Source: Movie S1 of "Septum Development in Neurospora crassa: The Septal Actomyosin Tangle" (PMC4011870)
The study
N. crassa grows as tubular hyphae that extend at the tip and are divided by cross walls (septa), each keeping a central pore. The authors tag actin and several other proteins with GFP, one per strain, and film living hyphae by laser scanning confocal microscopy to follow how septa develop.

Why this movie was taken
It is the low-magnification overview of growing primary hyphae, used for measurements of hyphal growth and septation. The strain expresses Lifeact-GFP (green), a reporter of actin; no other marker is shown and no drug treatment is mentioned. Hyphae grow on Vogel's minimal medium and are imaged by the inverted agar block method. Single panel, 98 frames, with the leading hypha entering from the left and its tip pointing right. No clock or scale bar is visible in the frames supplied. The frame interval of this movie is not stated; the paper gives 0.5 to 13 s for its time-lapses in general.

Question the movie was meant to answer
Where and when does the actin reporter concentrate in growing hyphae, and how are septa placed in space and time as the hyphae extend?

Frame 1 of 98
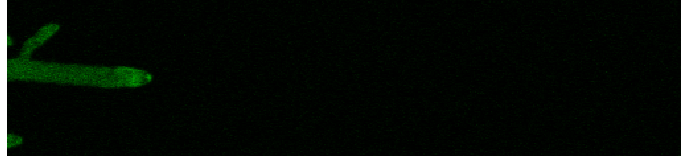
The leading hypha is a polarised tube that extends only at its apex, and it appears to be organised for growth rather than division at this moment. In Neurospora, turgor and cytoplasmic flow push the cell forward while vesicles carrying wall-building enzymes gather in the Spitzenkörper and fuse at the tip; just behind, a collar of actin patches is thought to recycle membrane by endocytosis. Farther back, actin is known to assemble into a cortical ring that constricts as new wall grows inward, leaving a pore through which cytoplasm and organelles still pass.

Lifeact-GFP binds filamentous actin, but its unbound pool also fills the cytoplasm, so only local enrichment points to actin structures. Here the reporter has a small bright spot at the extreme apex, probably actin in the Spitzenkörper, and a brighter zone a short way behind it, consistent with the subapical collar. The trunk behind is evenly labelled, with no transverse band, so no septum is assembling in the visible stretch; an older septum that has lost its actin would go unseen. A side branch has already emerged, and another hypha is just entering view below. The agar ahead is unoccupied, so the movie can test how far behind the advancing tip rings appear, and when.

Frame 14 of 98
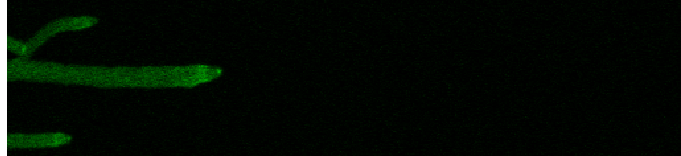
The leading hypha is extending steadily, adding roughly three hyphal diameters of new tube at a near-constant pace while the shank behind keeps its width, so wall expansion stays confined to the apex. Its actin apparatus travels with it: the apical Lifeact spot and the subapical zone advance together and leave no bright trail. That supports the earlier reading of a Spitzenkörper and endocytic collar, with filaments probably assembling near the tip and disassembling behind it. By the end the apex has become lopsided, with its spot off the midline toward the branch side, perhaps a small steering correction, since Spitzenkörper position is known to set growth direction.

The branch and the lower hypha also elongate, more slowly; the branch bends to run nearly parallel to its parent. Another tip reaches the branch base, where local brightness could be tip actin or overlap; fusion is not shown. No transverse actin band appears in the leading trunk, so growth continues without visible septum assembly there.

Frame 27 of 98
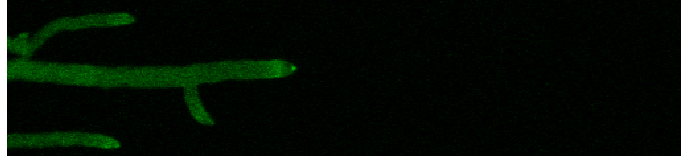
The leading hypha sets up a second growth site without giving up the first. A lateral branch pushes out of the lower flank about 1.5 diameters behind the apex, then elongates as a narrower tube that curves toward the parent's direction of travel. Lifeact is briefly enriched in the emerging bud and later in the branch's distal part, consistent with actin assembling at a new site of vesicle delivery, although no Spitzenkörper-like spot is resolved there.

The main tip advances at an unchanged rate, so it is not visibly starved of wall-building supply, but its axis tilts slightly away from the branch. The lopsided apex I read as steering was probably also the start of branching, because the branch arises from that bulging shoulder.

The apex regains its symmetry, and by the end its subapical actin zone is a sharper band. This band moves with the tip, so it fits an endocytic collar rather than a septal ring. No stationary transverse band forms, even beside the new branch.

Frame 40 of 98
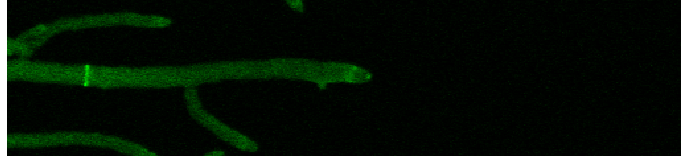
The leading hypha begins its first visible septum, and the contractile ring arises by condensation of a broader actin assembly. Lifeact first brightens faintly in a stretch of trunk about ten diameters behind the apex, well behind the lower branch. This zone strengthens to about 1.5 to 2 diameters long, then a sharp transverse line appears near its original middle. Signal behind the line clears first, while signal ahead of it spreads a little farther tipward before fading, leaving only the line.

As the zone builds, Lifeact in the trunk on either side drops by about 15 to 20 percent, then returns as the ring forms. The zone therefore probably draws on a shared local pool of actin, or at least of reporter, and releases much of it again.

The zone's brightest part stays put while the tip moves on, unlike the collar. In other Neurospora work such a zone is a mesh of actin cables that coalesces into the ring, and the formin BNI-1 forms cortical rings at septa (PMC3998894); myosin II probably helps draw the mesh together. The ring still spans the full hyphal width, so constriction is not yet visible.

The apex keeps its pace throughout, so septation and tip growth run concurrently. Late on, a second lateral bud emerges from the lower flank behind the collar, again without slowing the tip.

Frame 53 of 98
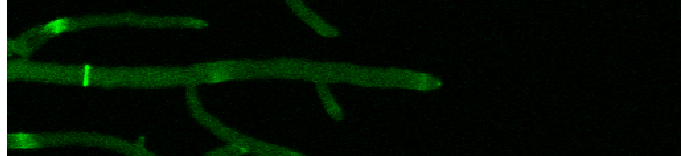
The colony is now septating in several compartments at once, each starting with a broad actin assembly. In the leading hypha, a second zone of Lifeact brightens just ahead of the lower branch's base, barely detectable until the end of the interval. It lies about eleven diameters behind the apex, close to the first zone's distance, and six to seven diameters ahead of the existing ring. Septation therefore seems to follow the tip at a roughly set distance, perhaps through a cell-cycle or polarity cue; two events cannot settle that.

Near the upper branch's base, a small bright spot is at first the advancing apex of the neighbouring hypha growing up beside it. Where that apex meets the branch, a much stronger zone builds. It probably belongs to the branch, but the two tubes overlap there, so whether contact helped set the site, or the hyphae fused, cannot be told. The lower hypha forms another zone while also budding a side branch. Neither zone has resolved into a single clean line.

The first ring brightens without narrowing, suggesting further filament recruitment or bundling before constriction. The main tip keeps its pace, apical spot and collar, while its newest bud elongates into a branch, so tip growth, branching and septation continue in parallel.

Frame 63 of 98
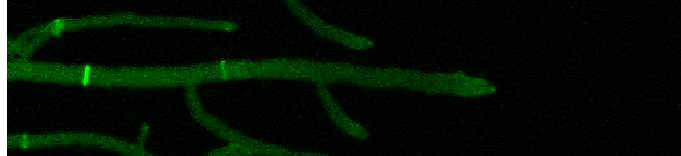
The septation programme now repeats: the leading hypha condenses its second actin zone into a ring. Lifeact first strengthens across a broad zone whose brightest part drifts tipward by almost half a diameter. A thin line then resolves at the zone's rear edge while signal persists on the tip-facing side, and finally only the line remains. The first ring's leftover signal was likewise on the tip side, about 6.5 to 7 diameters behind this one. Because the new line is much fainter than the zone it came from, many filaments probably disassemble or move on tipward rather than all being gathered into the ring, which may then recruit more actin, as the first did. Lifeact in the trunk ahead again dips by about a fifth while the zone is strong and recovers as the line clears, as it did around the first ring.

The lower hypha's zone likewise tightens into a narrow band. The upper branch's zone shortens chiefly by clearing on its rear side, so it contracts away from the branch base, and it also dims. The first ring stays bright without convincing narrowing, so ring assembly is evidently faster than constriction.

The main tip keeps extending with its apical spot. At the end its collar looks more diffuse and a small bump appears on the upper flank, roughly 1.5 diameters behind the apex, probably a new branch initial.

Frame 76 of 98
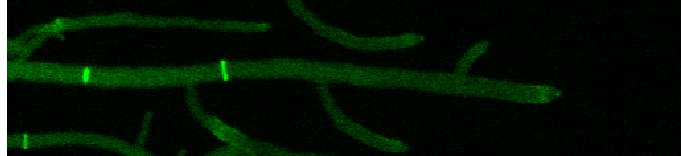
The oldest septum now begins to close: the first ring's Lifeact line shortens to about three-quarters of its former span and thickens, while the hypha around it keeps its width. Ring constriction, probably by myosin II coupled to inward wall synthesis, would explain this, although the growing wall is not labelled. The second ring brightens strongly at full width, so it is at the recruitment or bundling stage the first passed through earlier. The lower hypha's band, now a clean full-width line, brightens in the same way.

A new broad actin zone appears partway along the lower branch, so branches run their own septation programme. The upper branch's band rebrightens and then fades again; whether it closed or dispersed is unresolved. Beside it a thin outgrowth emerges from the branch's lower flank, either a bud next to the septal site or the neighbouring hypha's tip coming out after passing beneath the branch.

The suspected bump is confirmed as a branch, and the main tip keeps close to its earlier pace as its collar sharpens again. No clear third zone is evident in the trunk, although a seven-diameter spacing would place one about ten diameters behind the apex, so it may be nearly due.

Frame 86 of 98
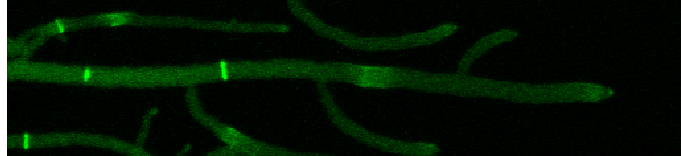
The leading hypha starts its third septum where the earlier spacing predicted. A broad Lifeact zone emerges faintly about ten to eleven diameters behind the apex, then strengthens while the tip moves on at its usual pace with spot and collar intact. Its brightest part stays in place, but its outer signal begins to shift tipward. It lies roughly seven diameters ahead of the second ring and has not yet resolved into a line. Three similar sites strengthen the case for a cue linked to tip advance, perhaps through the nuclear cycle: in filamentous fungi, signals from a subset of competent mitotic nuclei are thought to switch on the septation network (PMC3998894). Nuclei are unlabelled here.

The first ring narrows further, to roughly three-fifths of its original span, while the second is still nearly full width. The trunk thus holds three successive stages, youngest nearest the tip: assembly, ring, constriction.

The upper branch's fading band now looks like a transition rather than closure or dispersal, since a clean line forms there. A second zone brightens about five branch-diameters farther along, and a small side bump appears near the branch's tip, probably a bud. The lower branch's zone slides tipward by about one branch-diameter as it brightens, then shortens and dims slightly without yet forming a line.

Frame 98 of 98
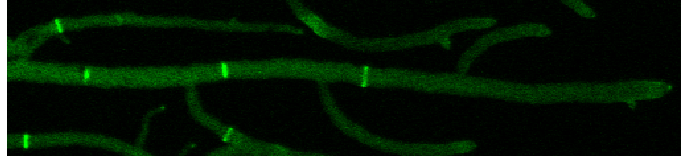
The third septum completes the same assembly sequence as the first two: actin in the broad zone condenses into a thin, full-width ring near its rear edge, first beside fading tip-side signal, then alone. The line resolves within about four frames and then brightens, supporting rapid condensation followed by slower recruitment or bundling. It lies as far from the second ring as the second lies from the first, to within a few percent, so septal spacing is strikingly regular, though the cue remains unseen.

The first ring closes further, to about half of its original span, and the second is now constricting too, to about three-quarters. Each ring therefore waited some 20 to 25 frames at full width before narrowing. Closure is much slower than assembly, and none finishes here.

The lower branch's zone resolves into a line at its rear edge, with signal lingering on the tip side. The upper branch's second band tightens and then loses most of its signal within about eight frames, leaving a faint remnant. It may be passing through a dim transition, as the first did, or the forming ring may be aborting, which other hyphae of this strain are known to do. The neighbouring upper hypha starts a broad zone.

The main tip slows only slightly, but its apex bulges, the collar spreads and a bud emerges from the lower flank, while the apical spot sits toward the opposite side. Branching and septation still proceed without stopping tip growth.

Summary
Each hypha grows by adding wall at its apex, while actin turns over between the tip and stationary septal sites. The leading tip advanced at a nearly constant rate through frames 1–98 (within about a tenth of its mean), carrying its apical Lifeact spot and subapical collar and budding successive lateral branches. Behind it, septa followed one sequence. A broad actin zone brightened while Lifeact in the nearby trunk dipped, condensed quickly into a thin full-width ring, brightened again, then constricted slowly.

The trunk's first ring appeared by frame 40, the second by 63 and the third between 86 and 98. The first began narrowing around frames 60–67 and spanned about half the hyphal width at 98, still open; the second began in the 80s and was at about three-quarters. Branches and neighbouring hyphae ran their own sequences. Myosin II contraction coupled to inward wall growth is the likely closing mechanism from other work; neither is labelled here. The frame interval is not stated, so times are in frames. In wild type the actin tangle takes about 2.5 minutes to become a ring (PMC3998894); the roughly ten frames seen here would then mean about 15 seconds each, only a guess.

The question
The movie answers where and when clearly, and how septa are placed only partly. Actin concentrates at the apex, in the subapical collar and, transiently, in broad zones that become septal rings (frames 1, 53, 76, 98). Trunk septa arise in order toward the tip, with zones first seen about ten to eleven diameters behind the apex. Spacing is about seven diameters (rings in frame 98), roughly the distance the tip grows in 25–26 frames, the approximate interval between septa. Three trunk septa support regular placement but cannot identify the cue. Closure is unfinished, and real rates need the frame interval and scale.

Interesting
1. The second and third rings each lie about two diameters ahead of a branch base. Trunk branches are spaced roughly like septa but less regularly, about 6.5 to 8.5 diameters against seven. Branches came first, so both may follow one polarity or nuclear rhythm. Confidence is low, with few pairs. Test by measuring many hyphae, including branching mutants, with labelled nuclei.

2. Zones move tipward as they condense. The second trunk zone and the lower branch's zone shift before the line forms, and at all three trunk rings the leftover signal lies on the tip side. The upper branch differs, its first band clearing mainly at the rear and its second fading before 98. Higher-magnification movies of actin and of myosin (MYO-2) show filaments leaving a new ring toward the next septal site, so old rings may seed new ones, although here the signal fades long before reaching it. Confidence is high for the shift, low for the purpose; test with photoconversion and myosin or formin mutants.

3. Rings brighten after condensing and before narrowing, and assembly is much faster than closure. The first two rings each stay at full width for some 20–25 frames. Filament recruitment may precede contraction, with wall synthesis limiting closure. Confidence is high for the timing, low for the cause. Test with labelled myosin and chitin synthase, and with inhibition of wall synthesis.

